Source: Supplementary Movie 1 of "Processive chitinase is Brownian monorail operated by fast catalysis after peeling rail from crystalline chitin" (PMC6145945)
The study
The authors use single-molecule imaging, crystal structures and molecular dynamics simulations to study how Serratia marcescens chitinase A (SmChiA), which breaks down crystalline chitin, behaves on its substrate. No cells are filmed; this is purified protein in a flow cell.

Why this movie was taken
It is the example recording for the single-molecule assay. SmChiA, with cysteines added for labelling, carries a biotin that binds a streptavidin-coated 40 nm gold particle. Purified crystalline chitin from Lamellibrachia tubes lies on the cover slip (general conditions: pH 6.0, 25 °C). Total internal reflection dark-field microscopy with a 532 nm laser records scattered light, not fluorescence: the gold particle scatters strongly, chitin much more weakly. Single greyscale panel, 21 × 17 pixels; the camera pixel is 66.7 nm, so about 1.4 × 1.1 µm if not rescaled. Recorded at 0.5 ms per frame, with one in 20 frames kept: 10 ms between movie frames, about 3 s in total. No printed clock or scale bar.

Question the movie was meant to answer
Does the position of the gold-labelled enzyme change over time, and if so, how?

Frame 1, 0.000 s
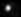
A single SmChiA molecule is probably sitting on a crystalline chitin fibril, reported by the 40 nm gold particle it carries. From other work, SmChiA is a processive family 18 glycoside hydrolase. An accessory domain and a row of aromatic residues help it hold the crystal surface, and one chitin chain threads into a deep catalytic cleft. There the substrate's own N-acetyl group assists bond cleavage. The enzyme releases the disaccharide chitobiose, then slides about 1 nm along the chain to reload without letting go. Each cycle must also pay the cost of peeling the chain off the crystal, and hydrolysis supplies free energy.

The experiment asks whether the bound enzyme stays put, wanders by thermal motion or travels in one direction, and whether it eventually detaches.

At this moment the gold gives one compact, nearly round, diffraction-limited spot, roughly 300 nm wide, so the enzyme, only several nanometres across, is located by the spot's centre. The compact spot fits a tethered particle, but one frame cannot exclude a free particle passing through, nor tell a catalysing enzyme from an idle one. The chitin scatters too weakly to show a clear fibril here, so its axis is unknown.

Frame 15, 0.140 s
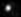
SmChiA stays attached over these 140 ms. The gold spot remains compact, bright and in essentially the same place. A free 40 nm particle would diffuse roughly 0.7 µm between successive 10 ms movie frames and several micrometres over this interval, so it would have left the field. This rules out the passing free particle left open earlier. It does not prove that the anchor is a productively threaded chitin chain, since an idle enzyme or a particle stuck to the glass would look the same.

The stillness does not mean catalysis has stopped. High-speed AFM in other work has SmChiA moving along chitin at tens of nanometres per second. At such speeds the enzyme would complete several 1 nm cycles here and advance only about 5–10 nm, around a tenth of a camera pixel. The slight shifts of the spot's peak are no larger than its frame-to-frame jitter, so neither direction nor stepping can be read yet.

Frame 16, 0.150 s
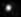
SmChiA remains bound, but its gold label jumps by about 26 nm within one 10 ms interval. The whole spot moves, with little change in shape, mostly along one direction and partly sideways. That is too far for catalysis: at tens of nanometres per second the enzyme would complete at most about one 1 nm cycle. Reading this as a processive run would require some twenty-five cleavages, or about 2.6 µm/s.

The jump is also about six times the roughly 4 nm wobble of the preceding frames. Ordinary rocking of the gold on its biotin–streptavidin tether should be sampled afresh in each brief exposure, so it would already have shown swings this large. More likely, the attachment itself changed: the enzyme may have slid or re-seated on the chitin surface, or the particle, several times wider than the enzyme, may have flipped to a new resting orientation. A shift of the fibril or stage could look the same. The test is whether the label swings back or keeps its new position; a single pair of frames does not establish a direction.

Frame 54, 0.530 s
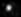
SmChiA remains attached for another 380 ms. Its gold label does not swing back from the jump at 0.150 s, so that was a lasting change of position rather than rocking on the tether. Instead the label creeps about 20 nm farther on, nearly all by 0.33 s, then almost halts, gaining only 1–3 nm over the last 200 ms. Its frame-to-frame wobble along the path also falls from about 4 nm before the jump to about 1.5 nm, so the particle is now held more tightly.

The early creep is fast for processive catalysis but not impossible: SmChiA averages about 52 nm/s in high-speed AFM (PMC7029130), or about 50 one-nanometre cycles per second. The halt is harder to reconcile, because at that pace the enzyme should gain about 10 nm in 200 ms. One guess is that the enzyme first settled into a firmer grip on the crystal and is now waiting to peel the next stretch of chain, or is held up by an obstacle. Alternatively, the early creep was only the gold coming to rest, and no catalysis has started.

The faint patches ahead of and below the label stay in place, which argues mildly against stage drift. The spot's 5–8% loss of scattered light more likely reflects the particle's height in the evanescent field, or illumination, than catalysis. Renewed displacement along the same line would favour a processive run.

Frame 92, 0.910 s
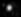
SmChiA leaves its halt and is probably now advancing along its chitin chain. Its gold label gains about 31 nm on the same heading as before, with almost no sideways movement and no return. The halt lasts to about 0.63 s and the label gains only about 6 nm more by 0.74 s. It then covers 15–20 nm within about 70 ms and afterwards proceeds at roughly 60 nm/s.

The later pace is what processive cycling would give: from other work, about 52 nm/s, or some 50 one-nanometre advances per second (PMC7029130). Thermal sliding could supply each advance, with chain peeling, cleavage and chitobiose release hindering backsliding. The short burst, at over 200 nm/s, would need four times that rate. Either several advances happened to follow in quick succession, or part of it was the enzyme or tethered gold springing forward after being held back; individual steps are not resolved.

The patches ahead of and below the label stay in place, so drift becomes less likely; only the patch behind it shifts forward, and may be the particle's own diffraction. The total scattered light drops by about 6%, so the lower peak is not only light spreading across camera pixels; a small change in particle height or orientation probably contributes. Persistence along this line is the next test.

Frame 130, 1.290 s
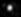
SmChiA stays attached and continues along the same line. Its gold label gains about 33 nm, extending the earlier displacement rather than reversing it, at an average of 86 nm/s, or some 30 one-nanometre advances. Progress is uneven: the label advances at about 75 nm/s to 1.08 s, slows to roughly 30 nm/s until 1.21 s, with a small dip of about 3 nm near 1.16 s, then moves at about 140 nm/s to the end of the interval. Random waiting for chain peeling between catalytic cycles would give such uneven progress. The dip is too near the label's wobble of about 1.5 nm to be read securely as a backward step of the enzyme.

The total scattered light jumps back up by about 5–7% within some 30 ms near 1.07 s, with little displacement in the plane. The particle therefore probably changed height or orientation on its tether, which reports the label rather than catalysis.

The label now lies about 110 nm from its start while the patches ahead of and below it have not followed. Whole-field drift is therefore unlikely, provided those patches are chitin scatter and not a fixed pattern in the optics. A continued heading over so many wobble widths fits a processive run better than wandering.

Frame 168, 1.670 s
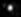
SmChiA remains bound, and its gold label keeps moving along one line. Both flanks of the spot shift by about 27 nm, with almost no sideways movement. The shift accumulates gradually, with small wavering but no single jump. Averaged over 380 ms this is about 70 nm/s, or some 26 one-nanometre advances, so processive travel is now better supported than reorientation of the tethered gold, which should level off within tens of nanometres.

Such one-way motion has a plausible chemical cause. From other work, SmChiA works from the chain's reducing end, and each cleavage shortens the chain held in its cleft. Once chitobiose leaves, the enzyme cannot regain its previous position with a full cleft, so thermal sliding is probably biased forward.

The patches ahead of and below the label again stay in place, which keeps drift unlikely; only the patch behind shifts, slightly and partly sideways. The changes in peak brightness come and go, so they do not report catalysis.

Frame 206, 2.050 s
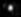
SmChiA stays attached and probably continues along its chitin chain. Its gold label gains about 20 nm over 380 ms, with only 3–4 nm of sideways movement. The shift accumulates gradually, with no jump or return, somewhat more slowly until about 1.90 s than after it. It averages about 52 nm/s, equivalent to some 19 one-nanometre advances and just the mean speed found for SmChiA by high-speed AFM in other work (PMC7029130).

Each advance needs the next disaccharide of chain peeled off the crystal before it can be cleaved. Peeling is probably a slow, chance-driven step, so progress should vary between intervals: with about twenty random events, a scatter of four or five is expected from chance alone. The lower pace than in the preceding interval is therefore no evidence of more tightly packed chitin.

The faint patches ahead of and below the label do not advance with it, which again argues against whole-field drift. The modest dimming does not follow the movement.

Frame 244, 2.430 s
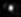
SmChiA remains bound and is probably still sliding processively. Its gold label gains about 25 nm, and both flanks follow the peak. The movement is steady, a little faster before about 2.25 s than after, without a lasting return. The average of about 65 nm/s means some 24 one-nanometre advances.

At this rate one 1 nm advance takes about 16 ms on average. Chain peeling, sliding, cleavage and chitobiose release must all fit within that time. A brief backward slip before cleavage locks in an advance would be hidden by the gold's jitter and 10 ms sampling.

The path also begins to bend, gaining about 6 nm sideways and tilting by some 15°. The fibril may curve gently here, or the enzyme may be tilting its label; the patches ahead of and below do not follow the label forward, so drift is a poor explanation for the run itself. The total scattered light dips by about 5% near 2.11–2.20 s and recovers while the label keeps advancing, so this dip reports the particle's height or orientation, or illumination, rather than an interruption of movement.

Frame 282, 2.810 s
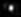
SmChiA remains attached and is still advancing, but with a short pause. Its gold label gains about 13 nm, averaging 35 nm/s, or some 13 one-nanometre advances. It moves about 6 nm by 2.5 s, stands still to within 1–2 nm from about 2.54 to 2.67 s, then gains another 8 nm with no large jump. During the pause it swings a few nanometres sideways and comes back, so the tethered gold probably shifts while the enzyme waits. At some 50 cycles per second, about six advances would be expected in such a pause, so the enzyme was probably held up by a stretch that is hard to peel, or slipped back as often as it moved forward.

The shifts since 0.530 s share one heading and total about 150 nm, or around 145 cycles without release. In high-speed AFM of other SmChiA molecules the typical run was about 31 nm, or 30 cycles, with a moving time of 0.7 s (PMC7029130), so this molecule is unusually persistent. Such staying power would fit aromatic residues stacking on the sugar rings: they hold the threaded chain at many weak contacts, which can probably be exchanged one after another as it slides.

The patches ahead of and below the label still have not followed it, so drift remains unlikely. No detachment is seen.

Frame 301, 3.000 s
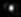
SmChiA remains attached, and its gold label gains about 11 nm over this 190 ms, with no jump or lasting return. The label's wobble is now only about 1 nm from frame to frame, so this is real movement. At roughly 45–60 nm/s it is what about ten one-nanometre catalytic advances would produce. The enzyme has therefore probably neither stalled nor slipped off its chain.

Over these 3 s, apart from the early jump, a halt and a later short pause, the label's position changes in small gradual increments of tens of nanometres per second, always forward. This is most simply explained by processive sliding, with cleavage and chitobiose release probably preventing return, rather than free wandering. Drift is unlikely, because the faint patches ahead of and below the label never followed it forward. Individual steps are hidden by jitter and 10 ms sampling. The run outlasts the recording, so some 150 cycles is only a minimum.

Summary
From other work, SmChiA threads one chitin chain into its cleft, cleaves off chitobiose, then slides about 1 nm to reload. Peeling the next stretch off the crystal may limit its pace, and cleavage probably prevents backsliding. In this movie, the gold label stays bound for all 3 s and travels along nearly one line.

Its net shift is about 208 nm: a sudden 26 nm jump at 0.150 s, about 50 nm in all by 0.530 s, then roughly 64 nm more by 1.290 s, 71 nm by 2.430 s and 24 nm by 3.000 s. The label nearly halts from 0.33 to 0.63 s and pauses again near 2.6 s. From 0.70 s to the end it averages about 63 nm/s, close to the 52 nm/s found by high-speed AFM (PMC7029130). If every nanometre is catalytic, that is some 150 advances, about one per 16 ms. Individual advances are hidden by jitter and 10 ms sampling. No detachment is seen, and no return of more than about 3 nm once the jump is past.

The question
Yes: the gold-labelled enzyme changes position, in one direction. After an early jump and halt, it moves gradually and steadily, with at most about 20 nm of sideways change, much of it from the jump. Tethered gold swinging in place cannot explain a 200 nm shift.

Uniform drift is unlikely. The faint patches ahead of and below the label stay within about 25 nm of where they began and never follow it forward. Only the patch behind follows, partly sideways. Interference could complicate this comparison, because the patches may be diffraction or fixed in the optics.

The movie answers the question clearly for net motion, but only partly for mechanism. Hydrolysis, step size and the fibril axis are not visible.

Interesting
First, movement begins only after a change of grip. The label wobbles by about 4 nm, jumps, wobbles three times less, waits about 0.3 s, then runs. The enzyme may have gone from loose surface binding to holding a threaded chain. I am sure of the sequence, but the cause is a guess, because the gold may simply have re-seated. An inactive mutant that still threads chitin should tighten without running.

Second, the enzyme outlasts the recording. A typical run in other work was about 31 nm, or 30 cycles, in 0.7 s (PMC7029130); this one exceeds 150 nm. I am moderately sure it is an unusually long run, though a chosen example would favour one. Longer recordings of many molecules, with aromatic cleft residues mutated, would test whether grip on the chain sets this.

Third, the path is nearly straight but bends gently by some 15–20° in the last second, where the pace also falls, from roughly 80 nm/s around 1 s to about 45 nm/s. The enzyme may be following a fibril that curves, onto chitin that is harder to peel. My confidence in a substrate cause is low, since chance waiting could explain much of the slowing. Imaging the fibril on the same spot, with repeated runs over it, would separate substrate from chance.

